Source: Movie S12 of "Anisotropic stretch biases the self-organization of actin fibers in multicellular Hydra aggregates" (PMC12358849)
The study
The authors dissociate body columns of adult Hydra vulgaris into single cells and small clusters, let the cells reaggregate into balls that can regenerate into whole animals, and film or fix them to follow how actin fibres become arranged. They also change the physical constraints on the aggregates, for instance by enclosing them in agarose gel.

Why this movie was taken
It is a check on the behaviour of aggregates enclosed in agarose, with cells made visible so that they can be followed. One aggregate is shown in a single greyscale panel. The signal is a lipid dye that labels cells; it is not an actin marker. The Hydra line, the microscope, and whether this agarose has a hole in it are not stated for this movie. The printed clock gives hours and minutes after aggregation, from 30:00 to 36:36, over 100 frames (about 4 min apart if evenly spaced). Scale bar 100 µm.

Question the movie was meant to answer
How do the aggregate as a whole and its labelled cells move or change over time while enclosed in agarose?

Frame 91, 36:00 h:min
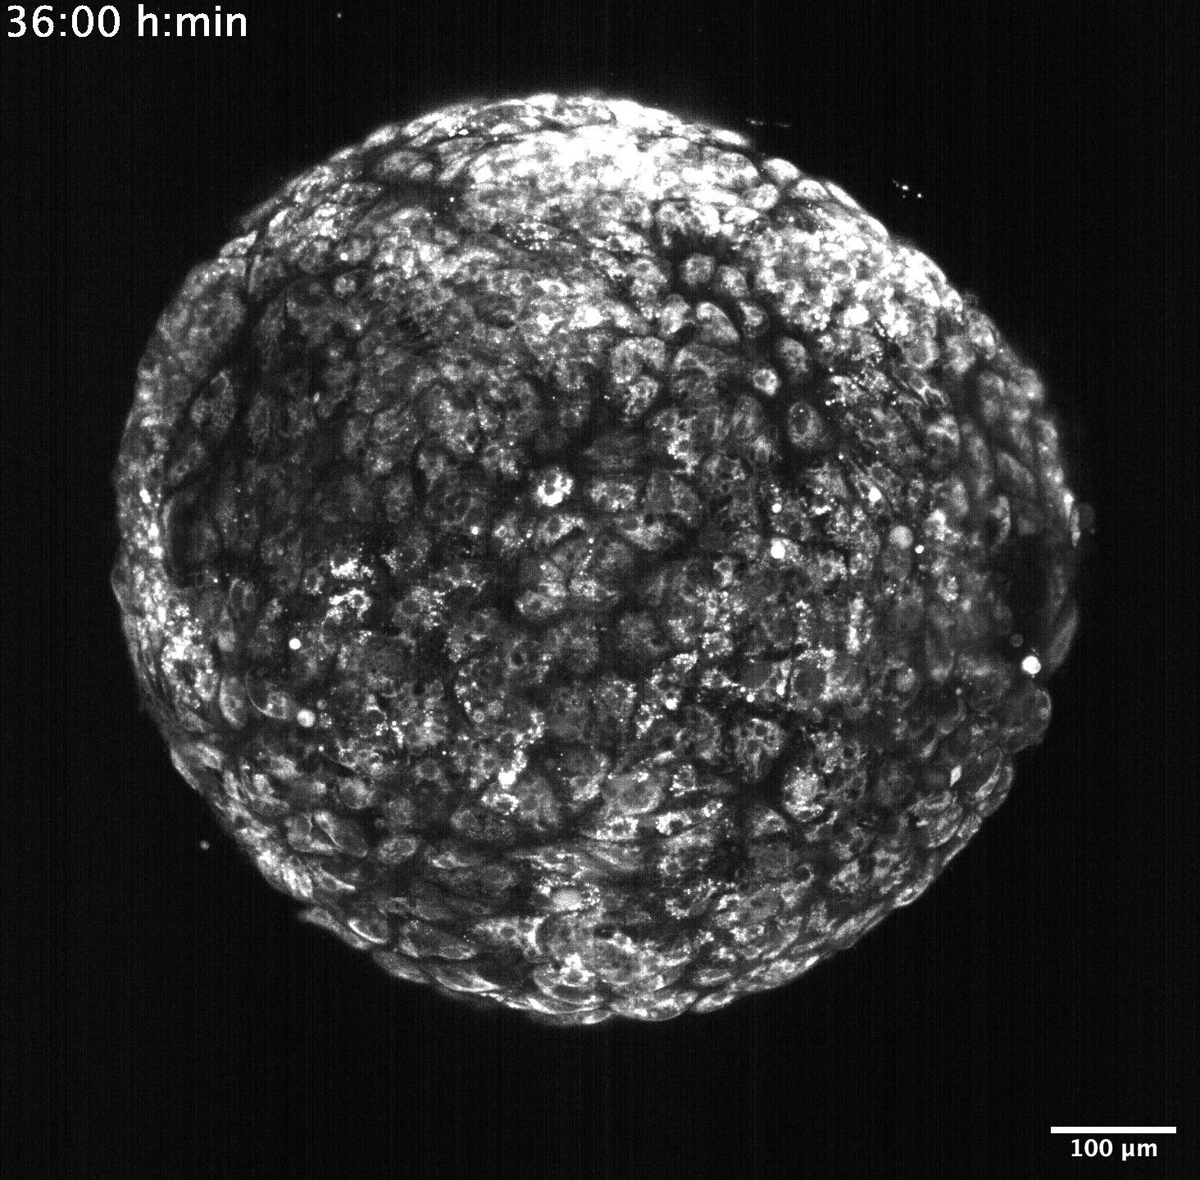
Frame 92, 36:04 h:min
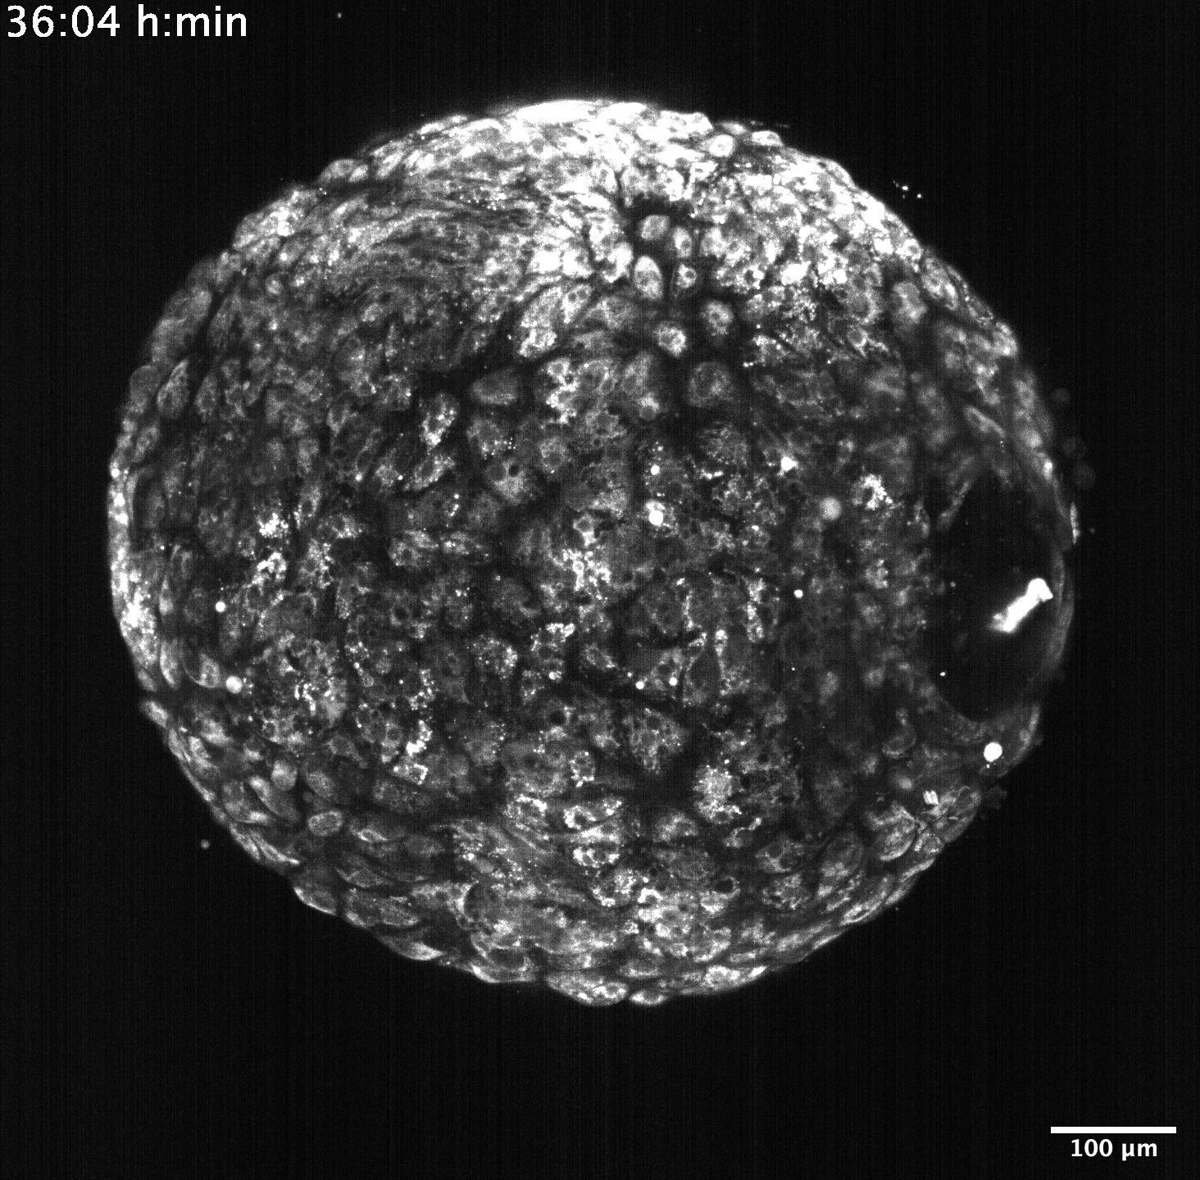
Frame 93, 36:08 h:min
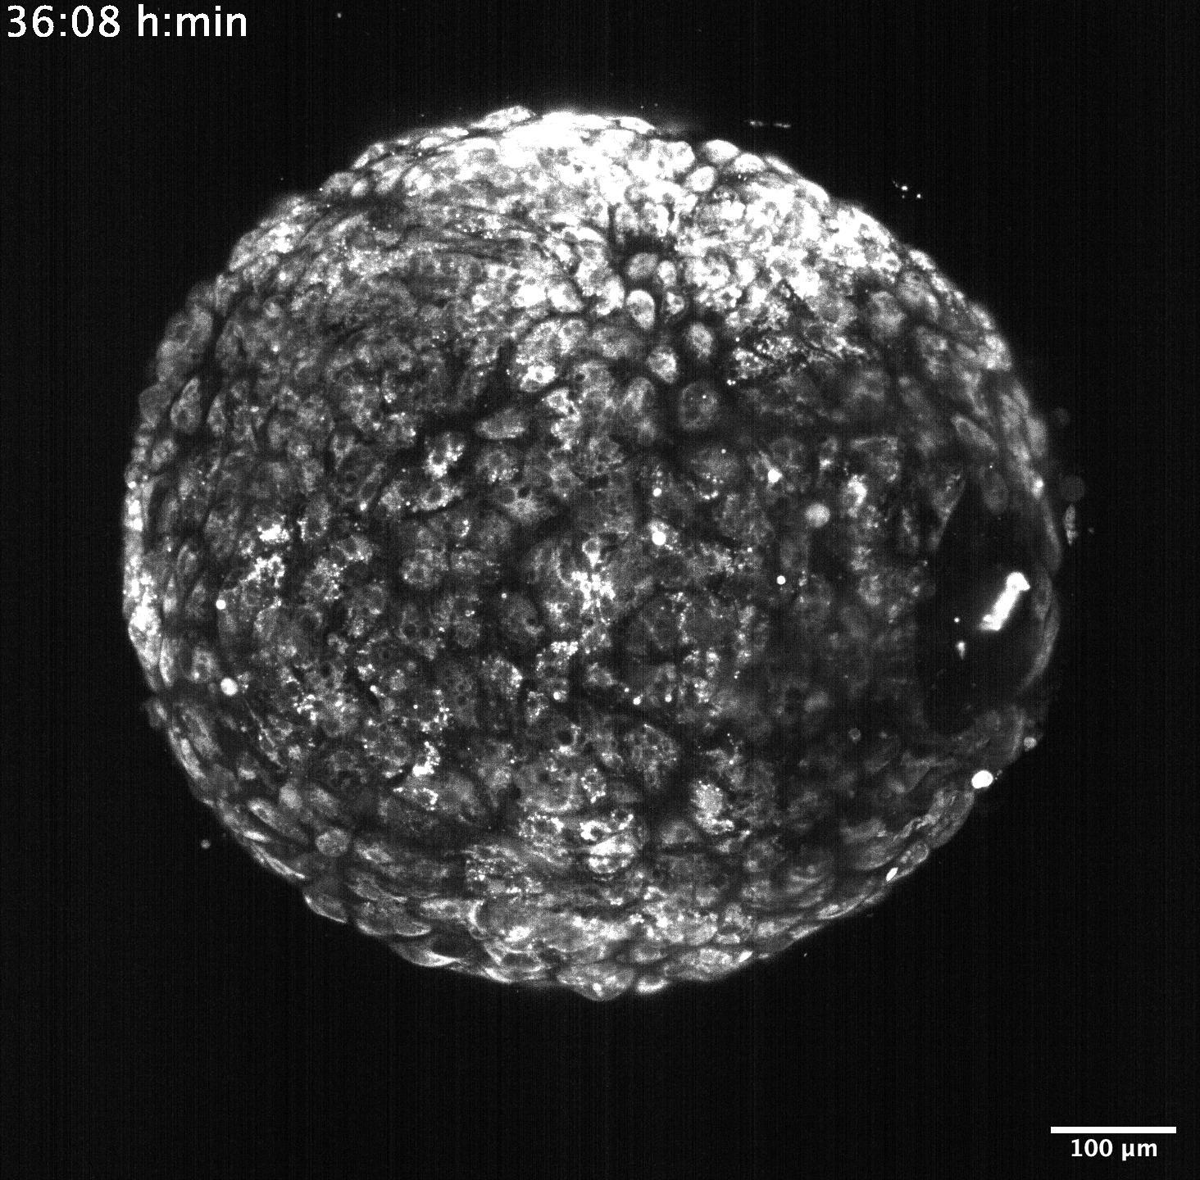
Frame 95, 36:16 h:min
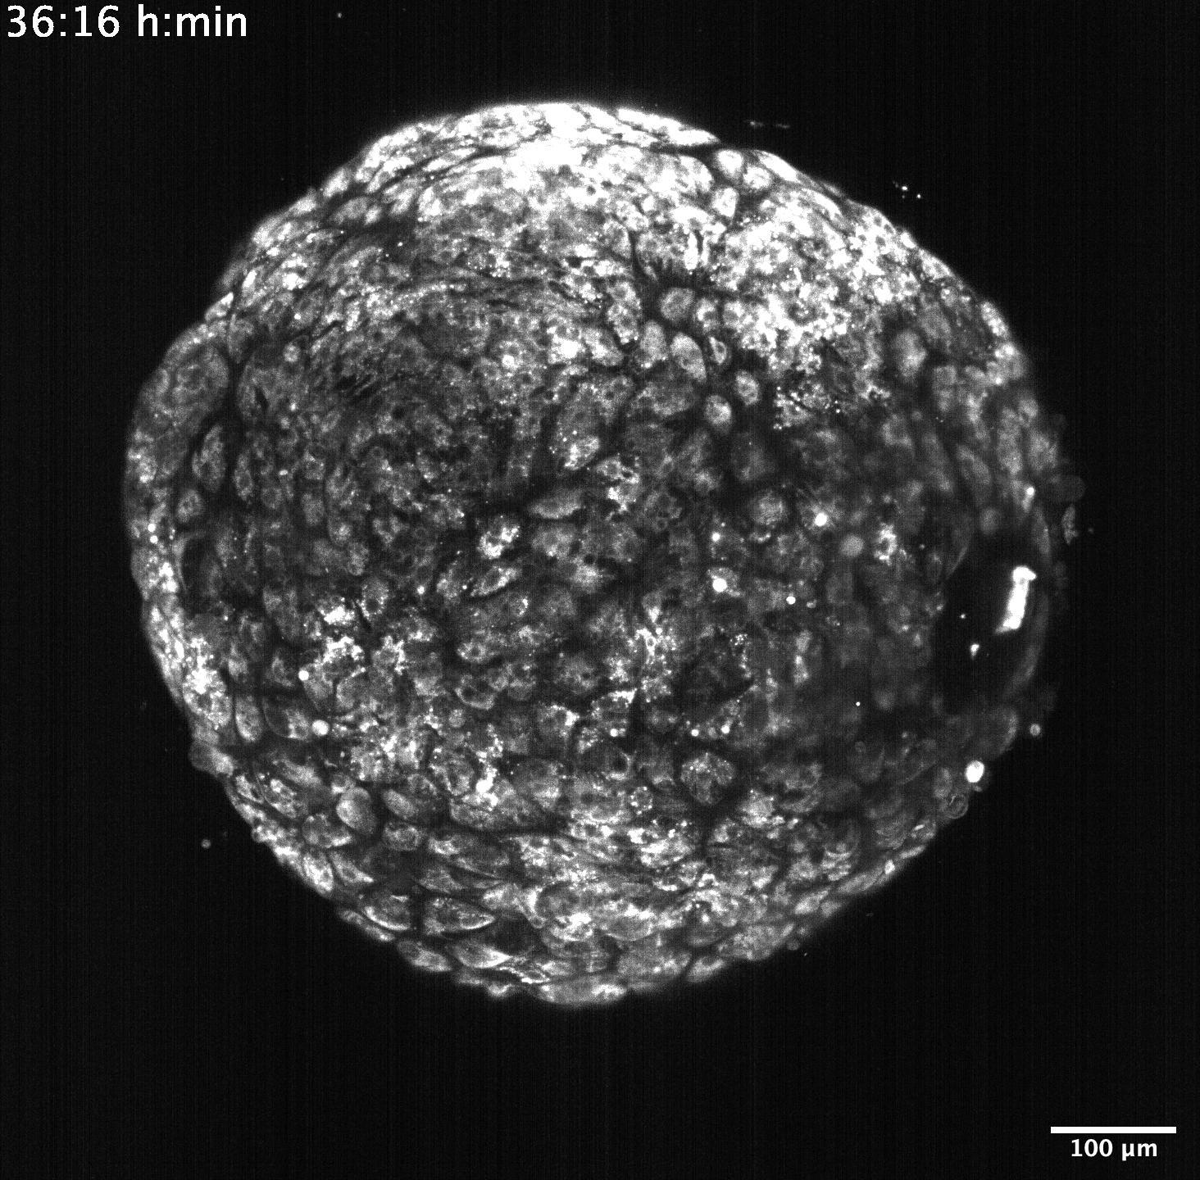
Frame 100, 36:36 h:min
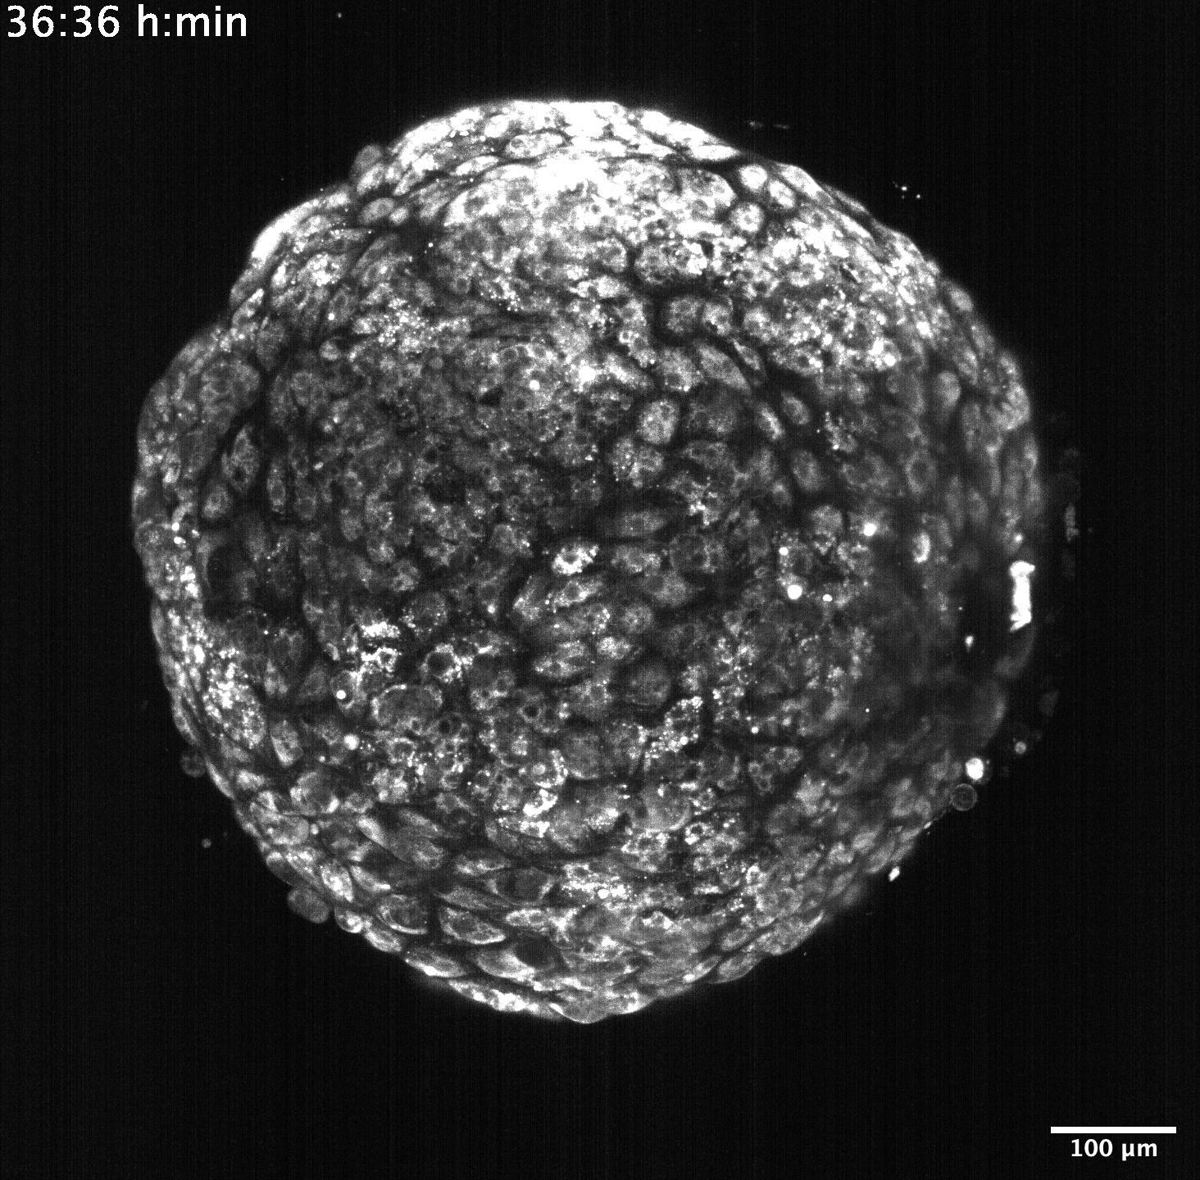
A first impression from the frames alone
Collapse releases a back-and-forth roll after hours without lasting rotation. Frames show: for nearly six hours cell order and orientation hold. After deflation, facing cells move up to about 100 µm away from the gap by 36:04, continue slightly by 36:08, then travel back toward it to 36:36, with cells coming over the rim, while gel specks stay put. Inference: swelling may press the ball against its pocket, with friction or adhesion blocking rotation, and deflation frees it. The reversal suggests alternating muscle contraction or elastic recoil. The confinement by agarose would then depend on inflation state, which matters for using gel as a rotation block.

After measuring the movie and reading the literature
Burst ball's skin slides away, then returns
In one film of one Hydra cell ball held in gel, the visible skin swung about 13 degrees away from a tear within four minutes of bursting and came most of the way back over the next 15 to 20 minutes, while the tear opened and then shrank.

What is missing comes first. This is one collapse of one ball, seen from one side, and no test here shows what drives the motion. The same event could not be checked elsewhere: the three large collapses in S5 and S10 are sampled every 10 minutes, and most points could not be followed across them.

What is seen is solid. The ball swells in agarose for nearly six hours with little net turning (about 1 degree over two hours; about 3 degrees over the whole period from a weak match). A gap appears at the right edge from 35:44. Between 35:56 and 36:00 the outline loses 13% of its area. In the next four minutes the facing sheet swings by a median 73 um, fitted by a 13 degree turn that explains 93% of the motion. After a pause it returns: the turn about the vertical axis is almost gone by 36:20, although cells finish 33 um lower. Gel specks stay still, and the method recovers known turns to 0.1 degree. The first reader's observation is correct.

The explanation is only partly supported. A rigid roll would enlarge the gap in view 1.4-fold, but it grew 5.6-fold, in height as well as width. So the wound truly opened while the sheet moved, and a pure roll is not enough. Gap area then falls as the sheet returns. I favour a gaping and shrinking rupture with the sheet displaced from it, in a ball that has lost wall contact.

Several measurements go against a simple version. The near lip moves exactly as a rigid turn predicts. Tissue closest to the gap moves least on the way out, in only 8 tracks, and the near lip stays about 8 degrees from its start when the central sheet is back. Gap area rises slightly at one step of the return. Left-rim cells pass round the edge and reappear. A roll alongside the gaping therefore remains likely. Loss of wall contact is inferred from shrinkage and debris left outside; friction was not measured.

The source paper already uses this movie to say that rotation does not occur before the first deflation. Its Figs 4, S2, S3, S6 and S7 show nothing of what follows. PMC11925399 describes very large Hydra ruptures that stay open nearly an hour and recover, with suspected layer sliding. What remains new is the measured swing and return in one gel-held aggregate. Fast two-sided imaging of many ruptures, with layer-specific labels, would separate gaping from rolling.

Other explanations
1. Whole-body roll and recoil of the freed ball, with the wound opening separately (about 30%). For: R2 0.93 for one rotation; left-rim cells go round the limb and reappear; near lip matches the rigid prediction; near lip does not go home with the sheet. Against: as the sole event it cannot make the observed gap (4121 predicted, 15883 seen), and the far edge does not turn with the face.
2. Fluid jet from the rupture pushing the ball away, then settling (about 10%). For: direction is away from the gap. Against: the main area loss precedes the swing by one frame; the fitted centre moves under 12 px in 91-92.
3. Muscle contraction driving either phase: cannot tell, no actin or calcium signal; it may underlie the best account or rival 1.
4. Ectoderm sliding over endoderm versus the whole wall moving: undecided; the dye does not show what fills the dark gap.
5. Stage drift or tracking artefact: excluded for 91-100.

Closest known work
Nearest: PMC11925399 (opened). Regenerating Hydra fragments, also imaged in soft agarose; rupture holes usually reseal in about 10 min; extremely large ectodermal openings in 8 of 13 samples remain open nearly 1 h, the spheroids recover their arrangement, and the authors suspect transient sliding of ectoderm over endoderm. Same: tear, wide opening, recovery. Left as new here: one aggregate (not a fragment), with the swing and return measured against fixed gel specks.
PMC12358849 (source, opened): same movie; no rotation before the first deflation; nothing found on the swing or reversal.
PMC8664257 (opened by keyword): inflation, rupture and deflation of spheroids in wells; no rotation in the passages found.
PMC8872179, PMC12286253, PMC11740953: abstract openings only.

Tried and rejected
The first dense tracking run returned nothing and was rerun at half size. Small-window matching lost 91-92 (111 points, incoherent), so a wider search with neighbour voting was used and later checked on known turns. Direct image-on-sphere fits failed (corr about 0.1) for 91-92, 93-94, 94-95, 91-100 and 90-100 and are not used for those. Sphere fits in S2, S5 and S10 had low correlation at collapses, and in S10 follow the outline centre, so are not trusted. Fixed-row lip positions are noisy because debris interrupts the gap. A rigid roll as sole explanation of gap growth was tested and rejected. Stage drift was tested and rejected.

